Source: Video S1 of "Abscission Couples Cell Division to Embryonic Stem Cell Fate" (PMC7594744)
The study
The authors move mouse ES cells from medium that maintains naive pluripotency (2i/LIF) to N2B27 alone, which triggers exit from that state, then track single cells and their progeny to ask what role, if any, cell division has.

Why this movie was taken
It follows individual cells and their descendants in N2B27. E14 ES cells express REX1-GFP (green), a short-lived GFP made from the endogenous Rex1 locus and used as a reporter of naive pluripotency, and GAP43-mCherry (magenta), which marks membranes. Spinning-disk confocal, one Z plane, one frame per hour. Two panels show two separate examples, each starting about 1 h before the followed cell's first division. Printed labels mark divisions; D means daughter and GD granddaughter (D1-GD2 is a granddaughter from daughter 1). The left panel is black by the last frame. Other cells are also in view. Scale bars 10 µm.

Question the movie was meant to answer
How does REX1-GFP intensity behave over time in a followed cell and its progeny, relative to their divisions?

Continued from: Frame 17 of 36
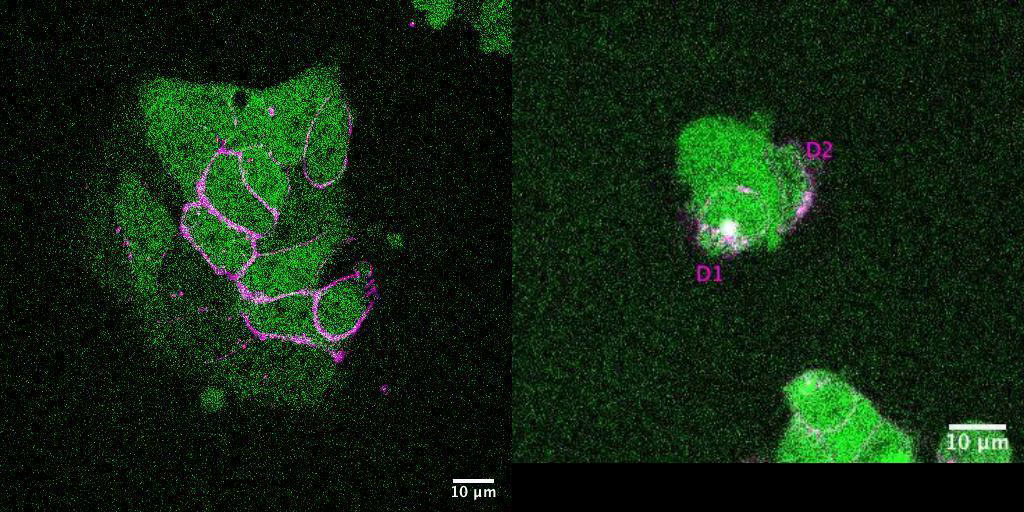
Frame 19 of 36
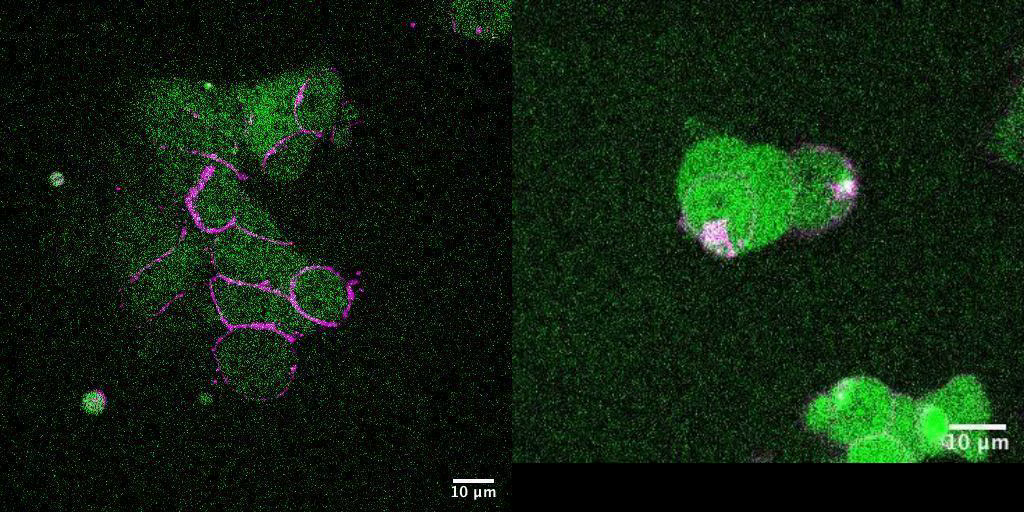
The left colony keeps losing REX1-GFP about 17 hours after the first division, with no second division marked. Its brightest cells have lost another third in two hours and more than half since the decline began, while GAP43-mCherry contacts have weakened by only about a fifth. General loss of focus is therefore unlikely, but GFP bleaching could contribute. The upper sheet held its GFP for an hour and then dimmed. If the decline is biological, its spread across many cells without visible divisions fits time-dependent loss of Rex1 synthesis better than a mitotic trigger. At the tail, a large, dim cell about 20 µm across has rounded within the last hour where faint, spread cytoplasm lay; it may be entering mitosis, though detachment would look similar. Small round bodies, brighter than the nearby tail, drift at the colony's margin and are probably shed cell fragments.

On the right, D2 has bulged into a rounded cell, still dimmer than its GAP43-poor neighbours, so thinness alone explains its lower GFP less well. Compact GAP43-rich patches lie at D1's and D2's positions, favouring cell-associated membrane, perhaps Golgi or endosomes, over passing debris.

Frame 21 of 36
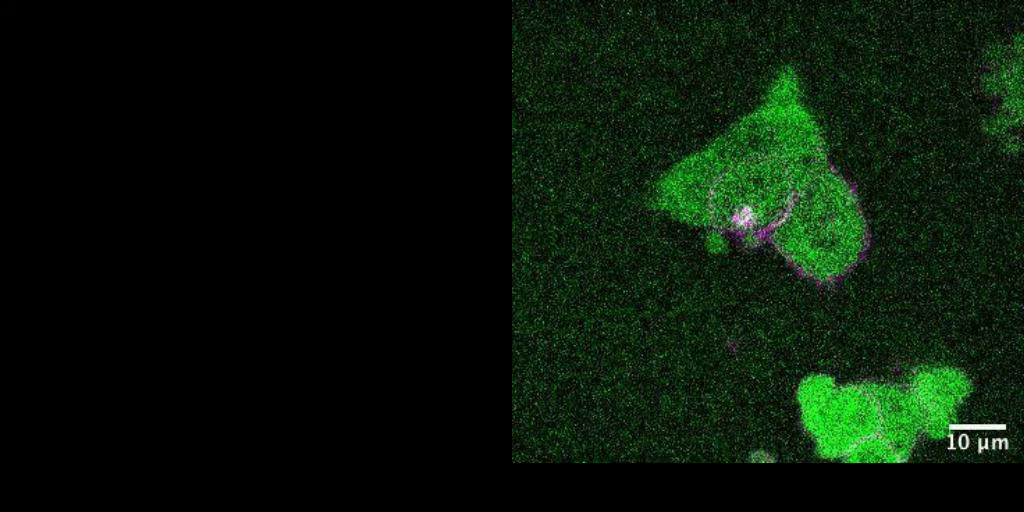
The left colony had spread into a thin, largely REX1-GFP-low sheet by about 18 hours after the first division, when its recording ended. The rounded tail cell gave way to faint, flattened cytoplasm with a curved GAP43-mCherry line nearby. A division completed between hourly frames and simple re-spreading would look alike, so mitosis there stays open. Either way the colony's loss began hours earlier, with no second division of its followed daughters marked, so a decline starting within one cycle is the simplest reading. One upper cell stayed brighter, consistent with asynchronous exit.

In the right example, the outlined cell that is probably D1 has lost about half its REX1-GFP within two hours, by about 19 hours after the first division and with no division of its own. Its GAP43-poor neighbours dimmed too as the group spread, so thinning contributes. D2, which changed from round to tapered to a compact oval, kept a steady lower level and now matches D1 across a curved GAP43-mCherry contact; its earlier deficit therefore did not mean that it was leaving first. A GAP43-poor neighbour briefly rounded out of the group, then respread as its companion sent up a pointed protrusion, which motility can explain without division. D2's bright GAP43 patch is no longer visible in this plane.

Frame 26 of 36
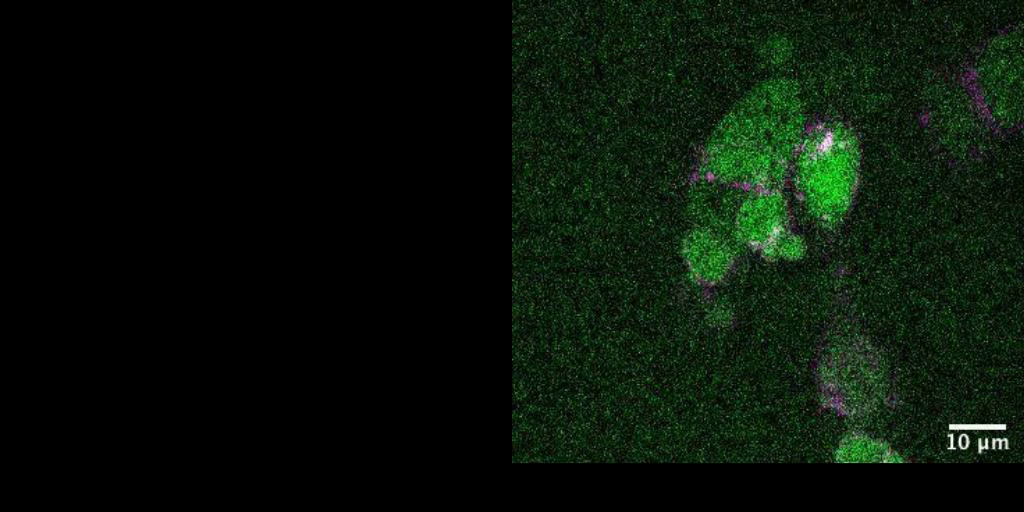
The right example now separates reporter loss from division: D1 divided about 23 hours after the first division, but its REX1-GFP had already fallen. The outlined cell that is probably D1 was dim by three hours before the second-division label and dimmer still an hour before it. An hour after that label, D1-GD1 and D1-GD2 were rounded and no dimmer than D1 had been, so mitosis itself brought no step down. Falling Rex1 synthesis and decay of the short-lived GFP during D1's interphase would fit better than loss triggered by mitosis.

D2 did the opposite: its displayed GFP nearly doubled as it became compact, and it was the brightest of the three when D1's daughters appeared. Its compact shape probably exaggerates this, and neighbours without marked divisions dimmed too. The sisters thus appear asynchronous, and D2's earlier deficit did not predict earlier exit.

The unlabelled group now shares a straight GAP43-mCherry contact. A small, compact body bright for both markers stayed near the granddaughters; whether it is a cell or a dying fragment is unclear. In the neighbouring cluster, a bright cell rounded out and dimmer cells later occupied the area, but movement prevents tracing one cell's decline.

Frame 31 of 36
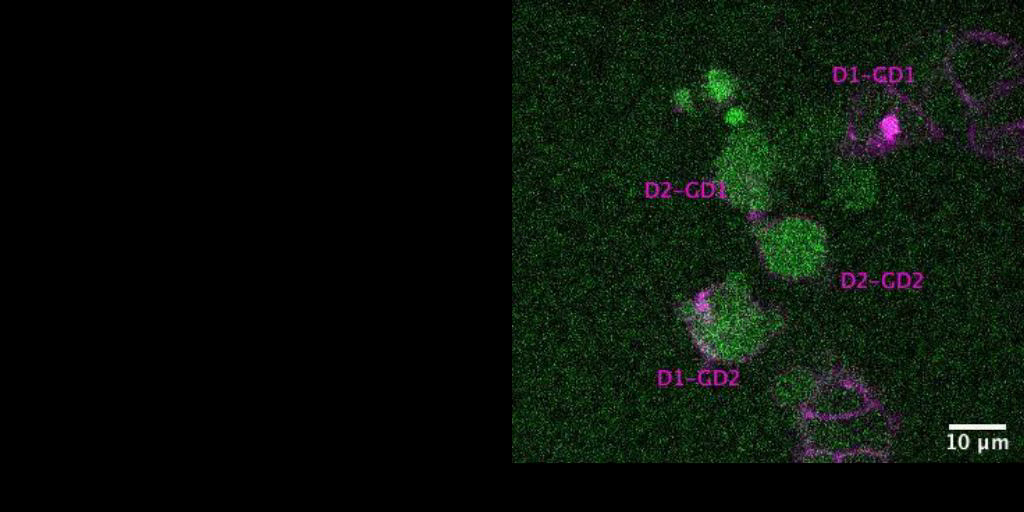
D2 has now divided, about 29 hours after the first division and some six hours after D1, and its REX1-GFP fell before that mitosis. The compact, bright D2 spread into a diamond and then a long cell, losing more than half its signal over the four hours up to its division label. Thinning accounts for part of this, but its daughters D2-GD1 and D2-GD2 are rounded and still no brighter, which favours a real decline as Rex1 synthesis drops and existing GFP decays. Their signal matches D2's an hour earlier, so the mitosis itself added no step. D2 thus repeats D1's order of events, loss starting within interphase, with a delay.

D1's progeny have meanwhile diverged: D1-GD1, outlined by GAP43-mCherry, is nearly GFP-negative, while D1-GD2 keeps moderate signal. As they were similarly dim soon after their birth, this difference probably developed afterwards, although focus could exaggerate it. The GAP43-poor neighbours faded too, without marked divisions.

Small, intensely GFP-positive spheres that appeared beside the group are probably fragments of a dying cell, so their brightness need not signal naive identity.

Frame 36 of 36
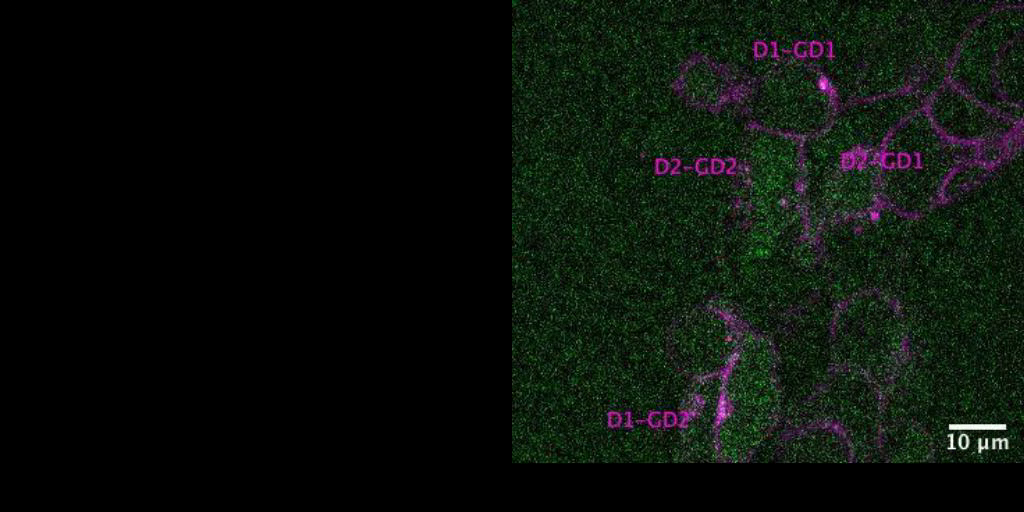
The granddaughters have almost completed reporter loss, and by about 34 hours after the first division REX1-GFP is near background throughout the lineage, with no further division marked. D2-GD1 and D2-GD2 faded as they went from rounded to spread, so thinning contributes. But compact cells dimmed too while GAP43-mCherry outlines stayed crisp, favouring decay of existing GFP after Rex1 synthesis fell. Faint signal remains in D2-GD2 and beside D1-GD2's label, so the earlier split between D1's daughters now looks more like different timing than different fates.

D1-GD1 and D2's daughters have also joined the neighbouring GAP43-outlined colony through continuous contacts, probably cadherin-based. Intensely GFP-positive bodies beside or within the lower group persisted for several hours, at times inside a GAP43 outline, then disappeared; neighbours may have engulfed dying fragments, or they may have left the plane.

In both examples REX1-GFP survived the first division, and its fall began without a marked mitosis. The right example adds that two sisters started at different times and finished as granddaughters. Mitosis is therefore not the immediate switch, in line with population work in which Rex1 loss hardly depended on cell-cycle phase at withdrawal (PMC5399622), though two lineages cannot exclude a permissive role.

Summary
In N2B27 these ES cells lose the 2i/LIF support for their naive network. Rex1 transcription then falls and the short-lived GFP decays, so the reporter follows exit with a lag. Both followed cells divided about 1 h into the movie while REX1-GFP-positive, and their daughters' groups stayed as bright or brighter over the next hours.

On the left, the daughters joined a neighbouring colony by about 7 h after division. The colony repeatedly spread, compacted and exchanged neighbours, began to dim at about 12 h and lost over half its brightness by about 17 h. It was mostly REX1-low at 18 h, with no second division marked.

On the right, the signal lasted longer. D1 roughly halved by about 19 h and divided at about 23 h; D2 lost over half from about 24 h and divided at about 29 h. All four granddaughters were near background by 34 h. Meanwhile blebbing, mobile groups gave way to flatter sheets with continuous GAP43-mCherry contacts.

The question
The movie answers partly. REX1-GFP survives the first division (frames 2–7), persists for hours, then declines gradually in the progeny. On the left the loss runs through frames 14–20, without a marked second division. On the right, D1 dims in frames 19–23 and D2 in frames 26–30, before their second divisions. Signal hardly changes across either second mitosis and reaches near background in the granddaughters by frame 36.

No mitosis therefore causes an immediate drop, but both followed lineages lost signal only after dividing, which leaves room for division to be required or to act after a delay. In population work, Rex1 loss was largely independent of cell-cycle phase at withdrawal (PMC5399622). The left picture in frame 2 repeats frame 4, so it cannot show behaviour just after division, and left frames 1, 2 and 11 are displayed darker. A single plane, possible bleaching, uncertain identities and only two lineages also limit precise onset times.

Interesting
Sister timing: D1 dimmed before D2, and D1-GD1 before D1-GD2, yet all ended low within hours of each other. D2 had been the dimmer sister shortly before, so level at one time did not predict order. Sisters may share an inherited schedule with small offsets. Confidence is low, because focus and shape affect brightness. Volumetric GFP normalised to a constitutive marker, comparing many sister and non-sister pairs, would test this; imaging midbodies would show whether slow sister separation contributes.

Surface remodelling: bleb-like bulges covered both followed groups while REX1-GFP was high (frames 5–8 left, 10–16 right), whereas thin sheets and sharp contacts dominated as it fell (frames 19, 36). Other work finds intense blebbing before spreading and a fall in membrane tension during exit, and constitutively active ezrin blocks spreading (PMC7875115). Confidence is moderate for the association here and low for cause. Following blebbing, membrane tension and REX1-GFP in the same cells would show which changes first.

Bright bodies: small GFP-rich spheres beside both examples, some on the right briefly inside a GAP43-mCherry outline, later disappeared. Neighbours may engulf dying fragments. Confidence is low. Z-stacks with annexin V, a caspase reporter and an acidic-compartment dye would distinguish engulfment from drift.

